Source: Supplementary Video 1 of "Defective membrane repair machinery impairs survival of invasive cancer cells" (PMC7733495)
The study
The authors grow MDA-MB-231 cells, an invasive human breast tumour line, on glass with or without fibrillar collagen I, film them, and study damage to the plasma membrane, its repair, and the part played by annexin proteins.

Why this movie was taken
It is part of the basic description of the culture system. Unmodified cells are on a glass coverslip coated with glutaraldehyde-fixed gelatin and then collagen I; a companion movie shows cells without collagen I. Single panel, phase contrast, no fluorescent marker or dye. The methods describe dishes whose coverslip carries a square pattern with an alphanumerical code, so fixed lines in the background may be that pattern. Field width is given as 600 µm. The methods state one image per minute for 2 h unless otherwise indicated; this file has 101 frames and no printed clock, so the exact time span is unsure. Playback 10 frames per second.

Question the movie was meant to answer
How do the cells behave on collagen I over the recording, in shape and in position?

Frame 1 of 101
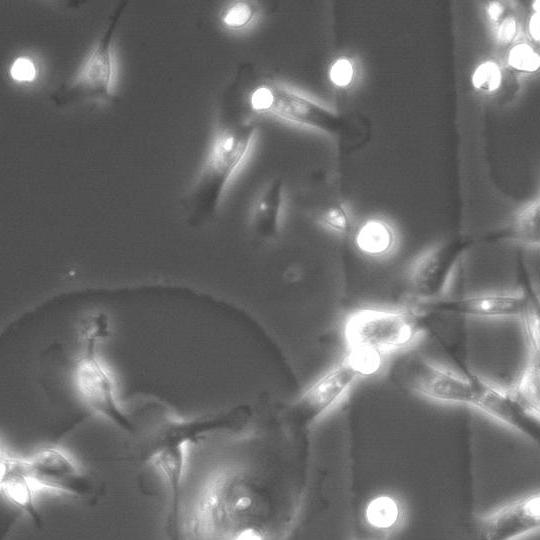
MDA-MB-231 cells are mesenchymal-type breast tumour cells that move largely as individuals, with only loose, transient contacts. In such cells, actin polymerisation pushes out a lamellipodium, integrins (α2β1 is a major collagen receptor) grip the matrix, and actomyosin contraction pulls the body and tail forward. Pulling on fibrillar collagen may also strain the plasma membrane, which is why the study pairs this culture with membrane repair. Here the cells are undamaged by the experimenter and unlabelled, and the movie asks how their shape and position change on collagen I.

The population starts out mixed. Many cells are already adherent and polarised: spindle-shaped bodies taper into long, thin processes, and some end in a thin, fan-like dark margin that is probably a lamellipodium. One cell near the lower edge is instead broadly spread and flat. Several others are round and strongly refractile, so they are thick and weakly spread; mitosis, recent or poor attachment, and dying are all possible, and one frame cannot separate them. On one side, elongated cells meet through their processes around a bright, rounded group. The collagen fibrils are not resolved; the straight bands, and perhaps the large arc, probably belong to the patterned coverslip and offer fixed references for migration.

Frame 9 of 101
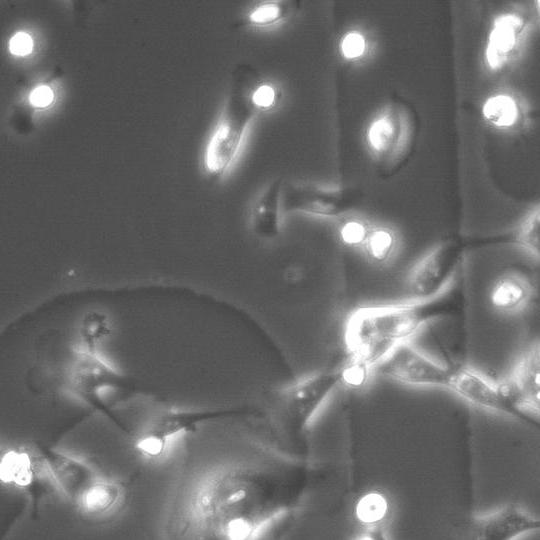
The spindle cells are crawling in fits: a lamellipodium keeps its grip at the front while the rear holds back, then lets go. The clearest case is the cell with a fan-like front in the upper middle. Its fan persists while the body stays stretched; then the rear frees itself between two successive frames, leaving behind a round cell that had touched it, and the body rounds up toward the fan and respreads as a crescent behind a broad lamellipodium. Probably actomyosin tension exceeded rear adhesion. Several other elongated cells also withdraw processes and shorten or round, so rounding here is often part of the shape cycle. One cell at the left edge instead becomes a lobed, refractile cluster, probably blebbing.

One round cell above the central group was mitotic: within about three frame steps it elongates, pinches into a dumbbell and becomes two daughters of about half its projected area, implying a contractile actomyosin ring. The broadly spread cell barely moves.

The crescent cell's body covers roughly 105 µm in eight frame steps, but much of that is recoil; its front margin advances about 55 µm. At one minute per frame even that is about 7 µm/min, against a mean near 0.6 µm/min for this line on plastic (PMC10752880), so the true interval is probably several minutes.

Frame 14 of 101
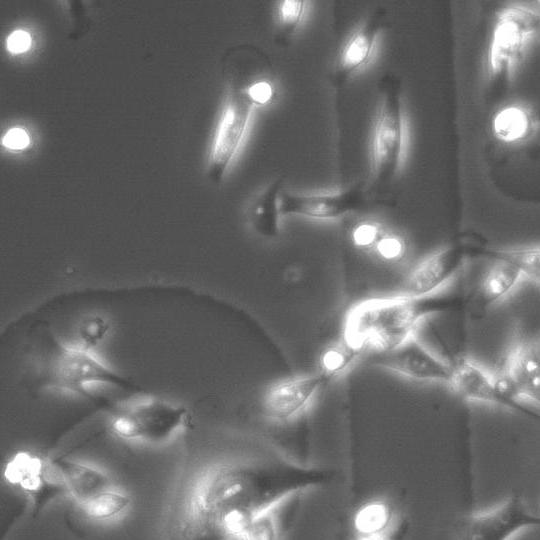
The cells extend slowly and retract fast, as expected when actin polymerisation builds protrusions step by step while tensioned adhesions fail suddenly. The crescent cell has lost its single broad front: two opposite ends lengthen steadily and draw it into a spindle across its former direction of travel, so it probably has two competing fronts and stalls. A rounded cell above it and another right of the central group respread, showing that they were viable and only temporarily rounded.

Retraction is abrupt elsewhere. A cell near the left edge loses its processes within one frame step and springs toward its lower one as a sphere. Under the large arc, a long process vanishes in the last step, leaving a short body with a ragged tip, perhaps retraction remnants; this cannot reveal whether its membrane tore.

The broadly spread cell is less static than it seemed, with a tapering process now growing from its side. The paired round daughters remain adjacent and unspread, so their adhesions have yet to mature.

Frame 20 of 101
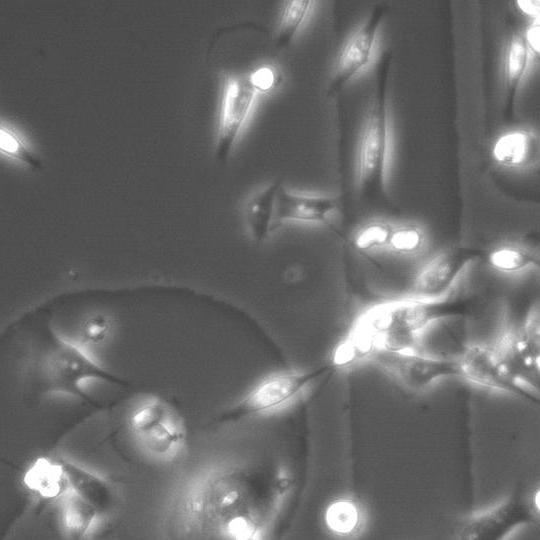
The retracted cells are rebuilding their adhesions, so losing a protrusion is usually reversible here. Of the two spheres near the left edge, the lower one grows a tapered process and lengthens again; the upper leaves view between two frames, perhaps because it was poorly attached. The elongated cell below the central group extends a new process away from the group while its rear stays tethered there, and its body shifts forward roughly 20 µm, as expected if a growing front is pulling against a held tail. In the upper left, a spindle with a round companion at its leading end spreads a wide, thin lamellipodium past it and begins to move up behind.

Release stays sudden: the broadly spread cell keeps its tapering process until the last step, then loses it, and a spread cell right of the group contracts into a bright oval within one step.

The daughters pivot around each other and elongate, probably early respreading, but remain paired. Under the arc, the shortened dark cell and the bright, compact cell pressed against it gather into a broad, translucent, two-lobed disc, so its width need not mean that either cell has swollen; without a dye their membrane integrity is unknown.

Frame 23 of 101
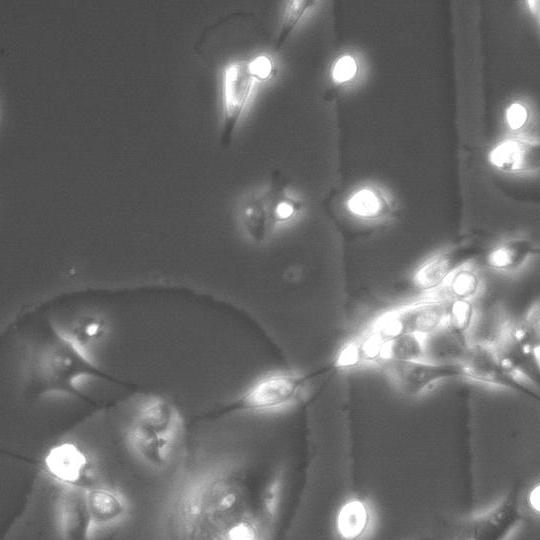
Front-held, rear-released contraction now appears in several spindle cells. The former crescent cell, which is now the long spindle above the daughters, loses its upper process first, shortens, then becomes a sphere near its lower end, with its body roughly 60 µm along. A thin margin is already spreading around it, probably a new lamellipodium; this favours adhesion failure under actomyosin tension over mitotic rounding. The spindle at upper right also springs into a sphere toward its lower process, while the one at upper middle shortens, then rounds. The horizontal spindle beside the dark, flat cell contracts into a small sphere, and its fate is open.

The daughters pivot, then disappear from their site within one step as two similar round cells appear at the central group's edge. These are probably the same pair, carried there by weak attachment or an unseen tether, since unspread cells can hardly crawl that far.

Recovery continues elsewhere: the bright oval right of the group keeps its hold and starts a process. The two-lobed disc under the arc stays broad, with a crease between its lobes that fits two cells in contact better than one swollen cell.

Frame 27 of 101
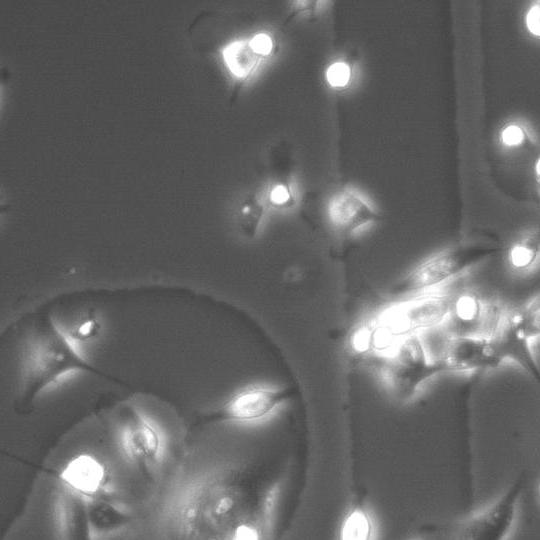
The central group and its outlying neighbour have come apart, showing that the link between them was under load. The elongated cell shifts about 20 µm away while the shared process thins; once the link is gone, the group's tapered edge cell recoils into a ball. The outlier stays stretched on its remaining adhesions.

Retraction again leads to recovery. The former crescent cell, rounded above the daughters' old site, extends a process, rounds once more, then flattens and spreads, strengthening the case for adhesion failure over mitosis. The two-lobed disc under the arc draws in to a compact, elongated mass, which argues against swelling; the thin edge around it is the fixed border of the patterned coverslip.

The upper-left spindle is migrating steadily: its tail shortens gradually as its body advances roughly 35 µm behind a faint leading margin. The round companion at its leading end travels along, probably attached to it.

Of the two presumed daughters, one dims and merges visually into the group, probably flattening, while the other stays round. In the last step, a nearby polarised cell right of the group springs into a sphere.

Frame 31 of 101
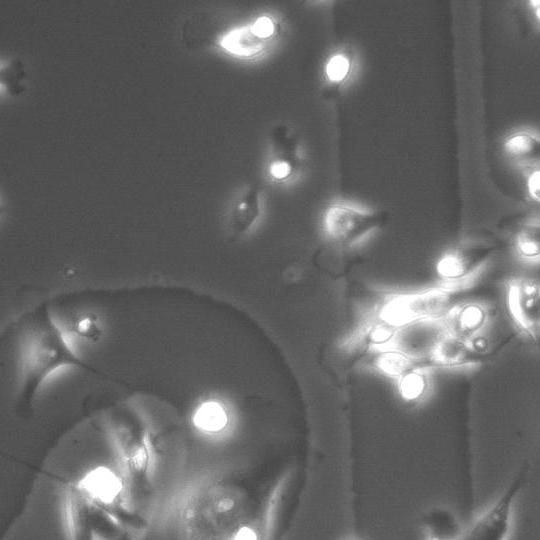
The group's edge cells are cycling between release and regrip. The ball that recoiled from the broken link, possibly with its round neighbour, flattens over four steps behind a broad, thin margin, probably a lamellipodium growing onto free collagen; so even a sudden loss of tension was recoverable. The outlier fails in sequence: the process facing the group retracts first, leaving a faint strand, then the far side rounds up, and its body ends as a sphere roughly 45 µm farther from the group. On the group's lower edge another cell withdraws its front and rounds, while its upper spindle shortens toward a process that still holds.

Fronts are also pulling bodies steadily. The small round cell in the upper middle, once the horizontal spindle, advances about 28 µm toward its fan, and the companion-bearing cell at upper left finishes withdrawing its tail as its front swings sideways, its round companion still attached. The former crescent cell, respread beside the group, grows a broad margin on one side while keeping a process on the other, perhaps competing fronts. The sphere formed right of the group is already respreading.

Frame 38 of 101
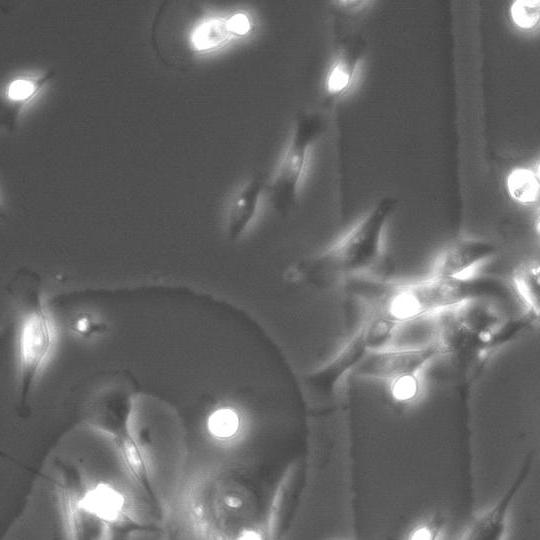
The population has swung toward respreading: new lamellipodia turn rounded cells back into polarised, load-bearing ones. In the upper middle, one sphere grows opposing fans and stretches into a spindle; the sphere above it later extends a process. The former crescent cell, above the group, keeps both its fronts and thins between them, its body drawn roughly 25 µm toward the group, supporting competing traction.

Within the group, the upper edge cell and a round cell on the right flatten within two frame steps, while the recovered opposite edge cell sends a broad process onto free collagen. The small bright beads beside the flattened right-hand cell could be blebs or fragments; membrane damage cannot be judged here. Under the arc, the compact mass resolves into two cells: a dark one pushing a fan outward and a thin spindle stretched behind it.

At far left, the three-pronged cell holds its shape, then abruptly drops its inward process and becomes a spindle, so asymmetric release resets its axis. The companion-bearing cell advances about 33 µm behind its fan, companion trailing. The outlier stays spherical; slow recovery or mitosis remain possible.

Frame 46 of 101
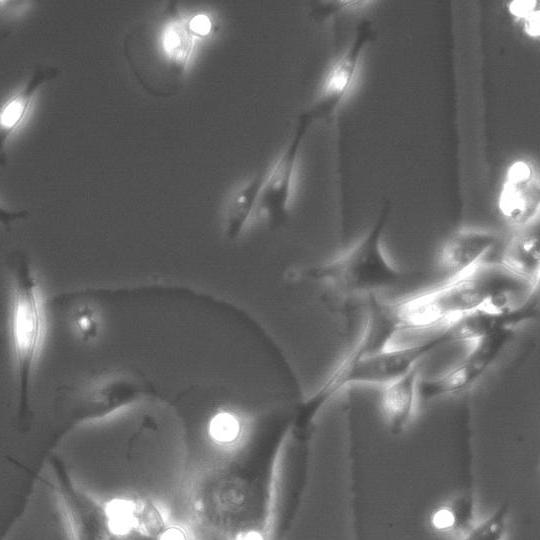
The group is loosening into a network of stretched, aligned cells, probably because each edge cell pulls outward on collagen while contacts still hold it to its neighbours. A bright, compact cell in its middle flattens into a long spindle within two frame steps. Others then lengthen more gradually and gaps open between them. The round cell on the lower edge waits longer, then spreads late, so recovery time varies between cells. The outlier remains spherical without dividing, leaving its state unresolved.

New contacts form as fronts advance: the group's outward process reaches cells at the arc, and the two upper-middle spindles extend toward each other and meet tip to tip. Above the group, competing fronts draw the former crescent cell into three points.

Release continues: the thin spindle inside the arc abruptly loses its upper hold and recoils into a compact body near its lower end, leaving its dark neighbour in place. The companion-bearing cell moves about 40 µm, companion attached, as its fan swings round, a turn in polarity. At the far right a second sphere comes in from outside the field and settles against the first, so this pair is a meeting, not a division.

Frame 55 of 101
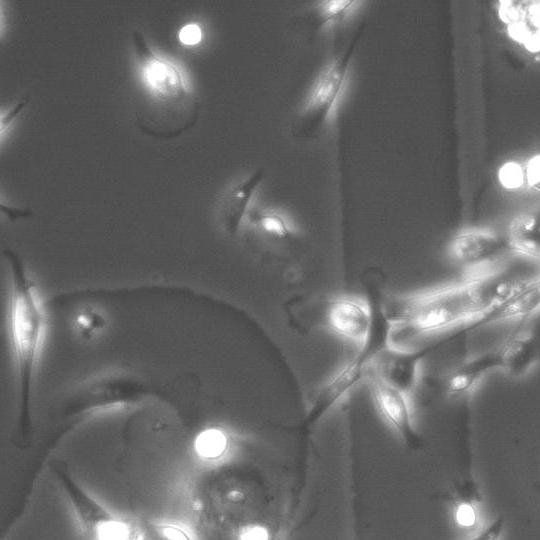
Contacts between cells prove as reversible as their grip on collagen. The two upper-middle spindles part soon after meeting; the upper keeps a broad front, while the lower shortens, loses its upper hold and rounds beside a thin margin. The group's process likewise loses its partner at the arc, which withdraws abruptly.

The former crescent cell, drawn to three points, resolves its competing fronts in sequence: it drops its upper prong, lies elongated against the group, then rounds toward a surviving outer margin and begins respreading. Probably that adhesion outlasted the others under actomyosin tension. A neighbouring group cell then extends a new process past it. On the group's lower edge, the late spreader becomes a spindle, while another cell rounds and starts to reflatten.

The companion-bearing cell completes its turn, advancing about 40 µm behind its reoriented fan while a thin tail forms behind. The companion stays almost still and a clear gap opens between them; whether a thin tether remains cannot be seen. The outlier remains an undivided sphere; the far-right spheres shift around each other, suggesting weak attachment.

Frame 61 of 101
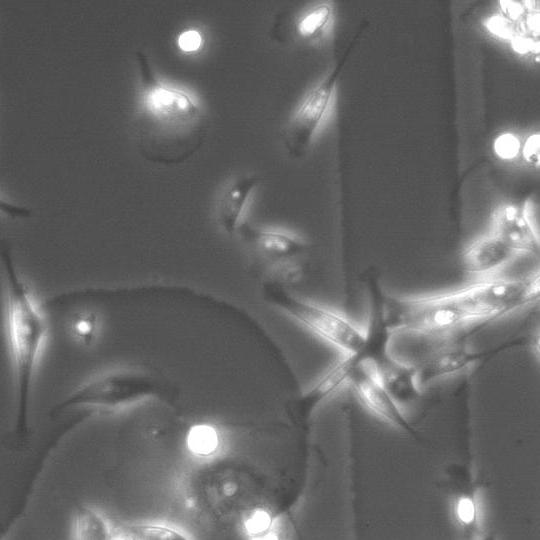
The former crescent cell, which had rounded at the group's edge, has rebuilt its polarity along the outer margin it kept. Its body lengthens behind that front over about three frame steps and becomes a spindle still touching the group, so a surviving adhesion probably seeds the new axis. A rounded cell on the group's lower edge also flattens, within one step, and then grows a long process.

Migration stays steady where one front dominates. The companion-bearing cell's fan advances about 28 µm with the tail following, while its round companion lags across a widening gap. The spindle to its right extends its front while its tail thins but still holds, so it is loading up.

Release remains sudden: a cell at the upper edge contracts into a bright oval in the last step, behind a thin front. The far-right spheres move together by about 30 µm, still round, beside a widening thin lamella; a spreading neighbour may be carrying them. The outlier, now a large sphere resting beside the broadly spread cell, stays undivided.

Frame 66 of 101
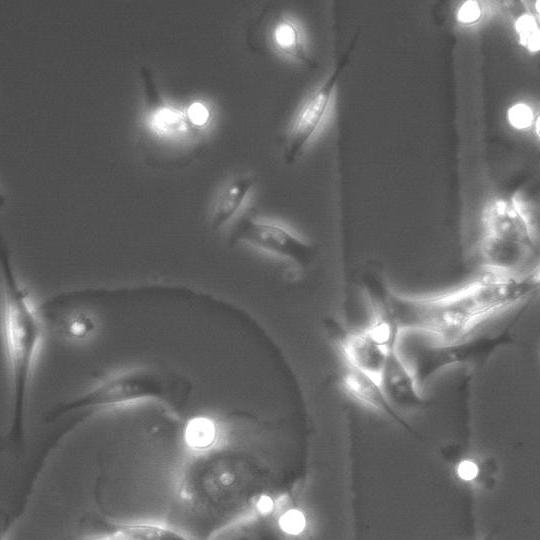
Contacts with neighbours can outlast grip on collagen. The former crescent cell, rebuilt as a group-edge spindle, loses its outer hold within one frame step, becomes a sphere against the group by the next, then reflattens there. Its neighbour's process toward the arc vanishes in the following step, so the outgoing arms collapse into a compact cluster. Probably actomyosin tension broke the distal adhesions while the cell contacts held. On the group's far side another cell flattens into a broad, dark shape, so spreading continues.

The companion-bearing cell advances about 24 µm, though its fan becomes fainter. Its companion first drifts after it across the gap, then jumps roughly 50 µm to its side in one step; an unseen tether probably recoiled, since a round cell could hardly crawl so far in that time.

Front-held release repeats: the upper-edge oval rounds and shifts about 35 µm toward its thin margin, and the lower-right oval springs into a sphere between thin margins. The spindle under the arc pushes its fan forward while its tail holds, still loading.

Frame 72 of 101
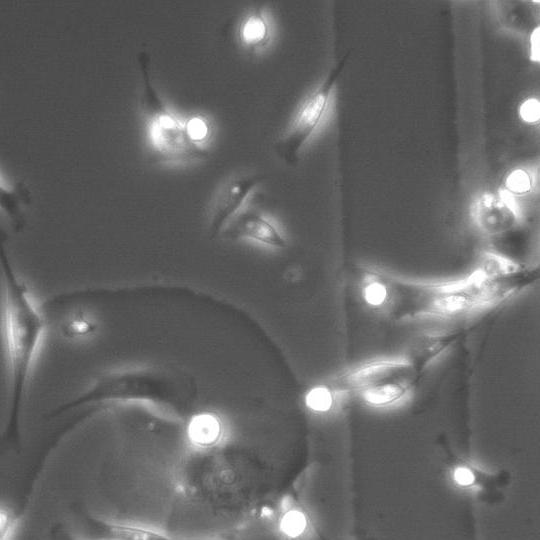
The compact cluster now splits, so cell contacts that outlasted the earlier release yield under continued pulling. The lower edge spindle loses its long process within one step and is a sphere by the next, drifting roughly 43 µm toward the arc. Meanwhile the bright upper cell contracts toward its own front and rounds about 40 µm away, beside the broad neighbour. The remaining edge cell then drops its outer process and contracts beside another into bright ovals. The dark, flat cell narrows into a thin strand that still links them to the upper cells, probably carrying load.

Fronts elsewhere pull steadily. The upper-edge sphere glides about 35 µm over six steps while barely spread, so rounded cells can translocate. The companion-bearing cell advances about 15 µm while its tail holds and lengthens; its companion moves with it, supporting renewed attachment. The lower-right sphere respreads with opposing processes. Below the upper-middle spindle, one of two touching cells extends its far tip, then loses it in the last step and shortens toward its partner.

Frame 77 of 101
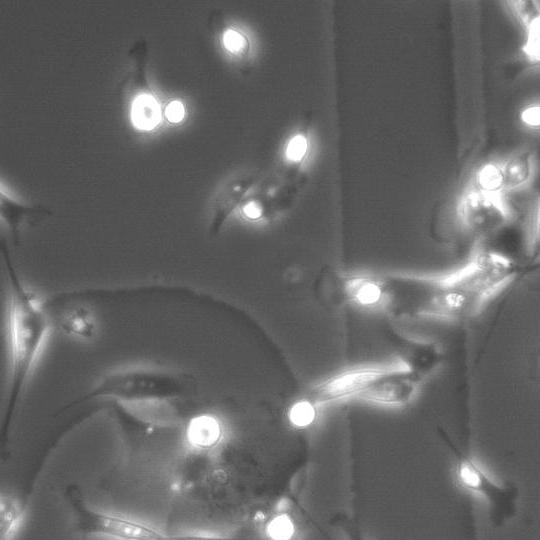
The cells keep moving by front-held, tail-released pulling, but a front is not guaranteed to win. In the upper-middle spindle the tail fails: its front creeps toward the touching pair below, the tail lets go in one frame step, and the body rounds about 43 µm along behind a front that then reaches the pair. The pair's lower cell meanwhile rounds up, with thin, dark margins spreading toward the newcomer, so a new contact is probably forming.

The companion-bearing cell does the opposite. Its fan narrows gradually and is lost as the body rounds, and over the following steps the body moves about 25 µm back toward the old tail, with its companion following. Tail adhesions probably outlasted the front, and the broadening of that old tip suggests that polarity may be reversing.

The strand linking the group's halves gives way early. The dark cell rounds but later grows a thin margin back toward the upper cells, while one neighbouring bright oval relengthens into a spindle. A round cell at the upper group's edge starts a new lamellipodium onto free collagen, and the lower-right cell enlarges its fan while its opposite process thins.

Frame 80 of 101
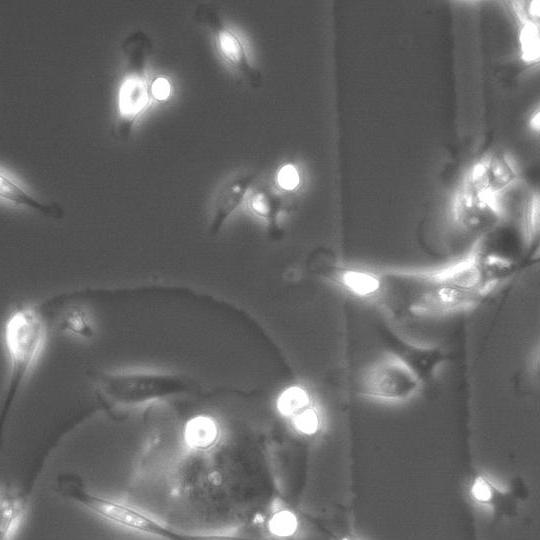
The companion-bearing cell has reversed polarity, as its broadened old tail tip suggested it might. That tip enlarges and the body follows about 23 µm toward it, companion attached, while a second process grows from the opposite side. The upper-edge cell also respreads, with two opposing processes.

Release continues in the lower half of the group. Its bright spindle lets go within one frame step, contracts onto the round cell at the arc and is a sphere by the next. The two spheres then pivot together and could pass for daughters, but they arose by recoil, not division. The lower-right cell loses its thinned tail in the last step and rounds about 19 µm toward its fan, again front-held. At far left a long spindle rounds toward one end, its lower tail still gripping.

The upper-middle cell finishes rounding and moves about 36 µm toward the pair, whose lower cell reflattens and extends a new process. The upper group's edge cell elongates toward its lamellipodium, so traction is building there.

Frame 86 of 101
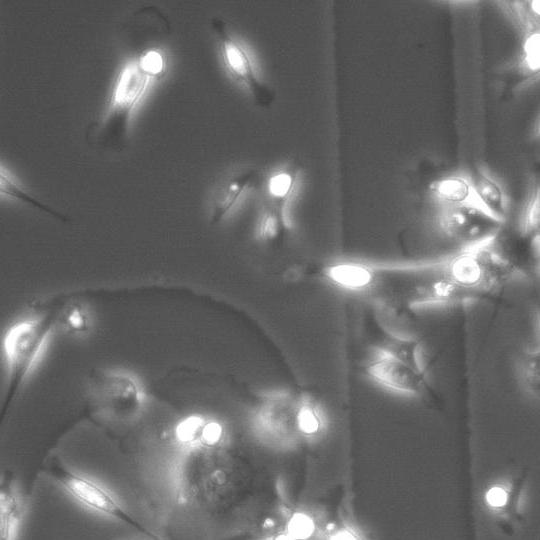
A true division now stands apart from the adhesion-driven rounding. The large sphere beside the broadly spread cell, the outlier that let go of its last holds near frame 30, elongates, then becomes two adjoining round cells within about two frame steps and stays in place. It had kept its full size for about fifty steps, so that long spherical phase was, at least at the end, mitotic rounding, probably closed by actomyosin ring constriction; its earlier part may have been failed respreading or a slow mitosis. The two spheres at the arc behave differently: one flattens into a broad, thin disc over about three steps while the other stays bright, supporting recoil and respreading.

The loaded spindle under the arc finally releases: its long process lets go in one step and the body contracts about 20 µm toward the opposite end. The companion-bearing cell grows fans at both ends and lengthens between them with little net travel, so its reversal has become a tug of war. The upper-edge cell, by contrast, advances about 16 µm toward its enlarging front as the other end narrows.

In the group, a lower cell rounds while the long strand beside it persists, and the upper edge cell's lamellipodium extends.

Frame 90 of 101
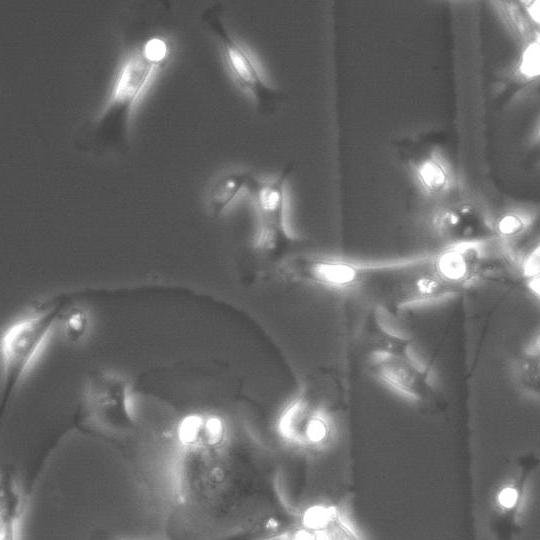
Several group cells let go within the same frame step, as if they had shared one loaded anchorage. The upper edge cell loses the taut tail that ended at a dark junction. In the same step its flat neighbour rounds up and the stretched cell beyond shortens, while the junction itself disappears. Probably one failing contact shifted tension onto the others; chance coincidence is possible. The edge cell, still held by its lamellipodium, then advances about 29 µm toward it, while the neighbour ends as a sphere about 43 µm the other way.

Below, the strand holds as its bright spindle moves about 17 µm outward, its front meeting a new margin from the upper-middle pair, whose rounded cell is flattening.

At the arc, the spread disc draws together into a bright crescent beside its sphere, which could mean either a failed spread or the start of a new axis. The upper-edge cell stretches between both ends, and the companion-bearing cell's lower fan broadens as its upper margin fades, favouring the lower end. The new daughters stay adjacent and unspread.

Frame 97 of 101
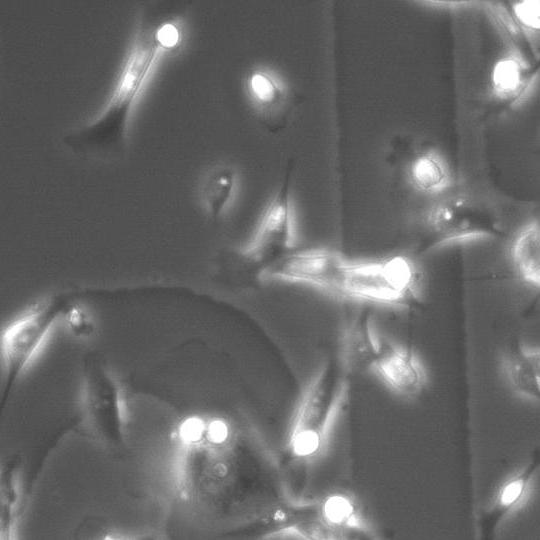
The lower half of the group breaks from its anchorage and recoils as a unit, so cell contacts again outlast grip. The taut strand holds at first, then its far end lets go within one frame step. The sphere beside it, which had been creeping the same way, is drawn about 50 µm toward the bright spindle over the next three steps, and that spindle flattens against the upper-middle pair. Actomyosin tension probably powers this recoil. The pair's left cell parts from its partner at about the same time, perhaps because load was redistributed.

The sphere from the earlier shared release flattens within about three steps, supporting recovery. At the arc, the crescent cell lengthens into a spindle with its sphere at one end, so drawing together was a step toward polarising.

The upper-edge cell drops its tail and rounds about 34 µm toward its front. The companion-bearing cell stretches behind its enlarged lower fan, while its companion, at the upper end, shifts the opposite way. The daughters remain round.

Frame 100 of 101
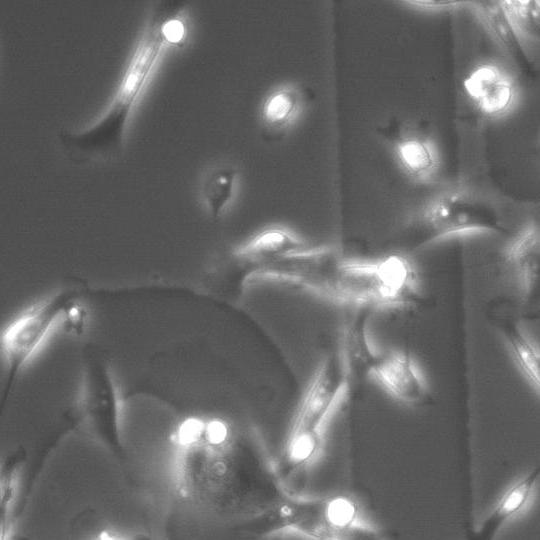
The upper-middle cell touching the recoiled group fragment repeats the distal-release pattern: its free upper process lets go within one frame step, and its body rounds briefly, then flattens along its neighbour, about 28 µm toward the contact. The surviving front and cell contact probably outlasted that distal adhesion under actomyosin tension.

Rounded bodies also keep translocating. The upper-edge cell moves about 29 µm toward its thin margin, and the original group's edge cell about 24 µm toward its ruffled front. At the arc, the sphere on the spindle shrinks and dims in the last step, perhaps starting to respread.

The far-upper-right sphere loses its link to its neighbour and becomes lobed; blebbing after release, division or dying are all possible. The companion-bearing cell holds its lower fan with little travel, a front without effective tail release. The daughters stay paired and round, so they have not yet rebuilt adhesions.

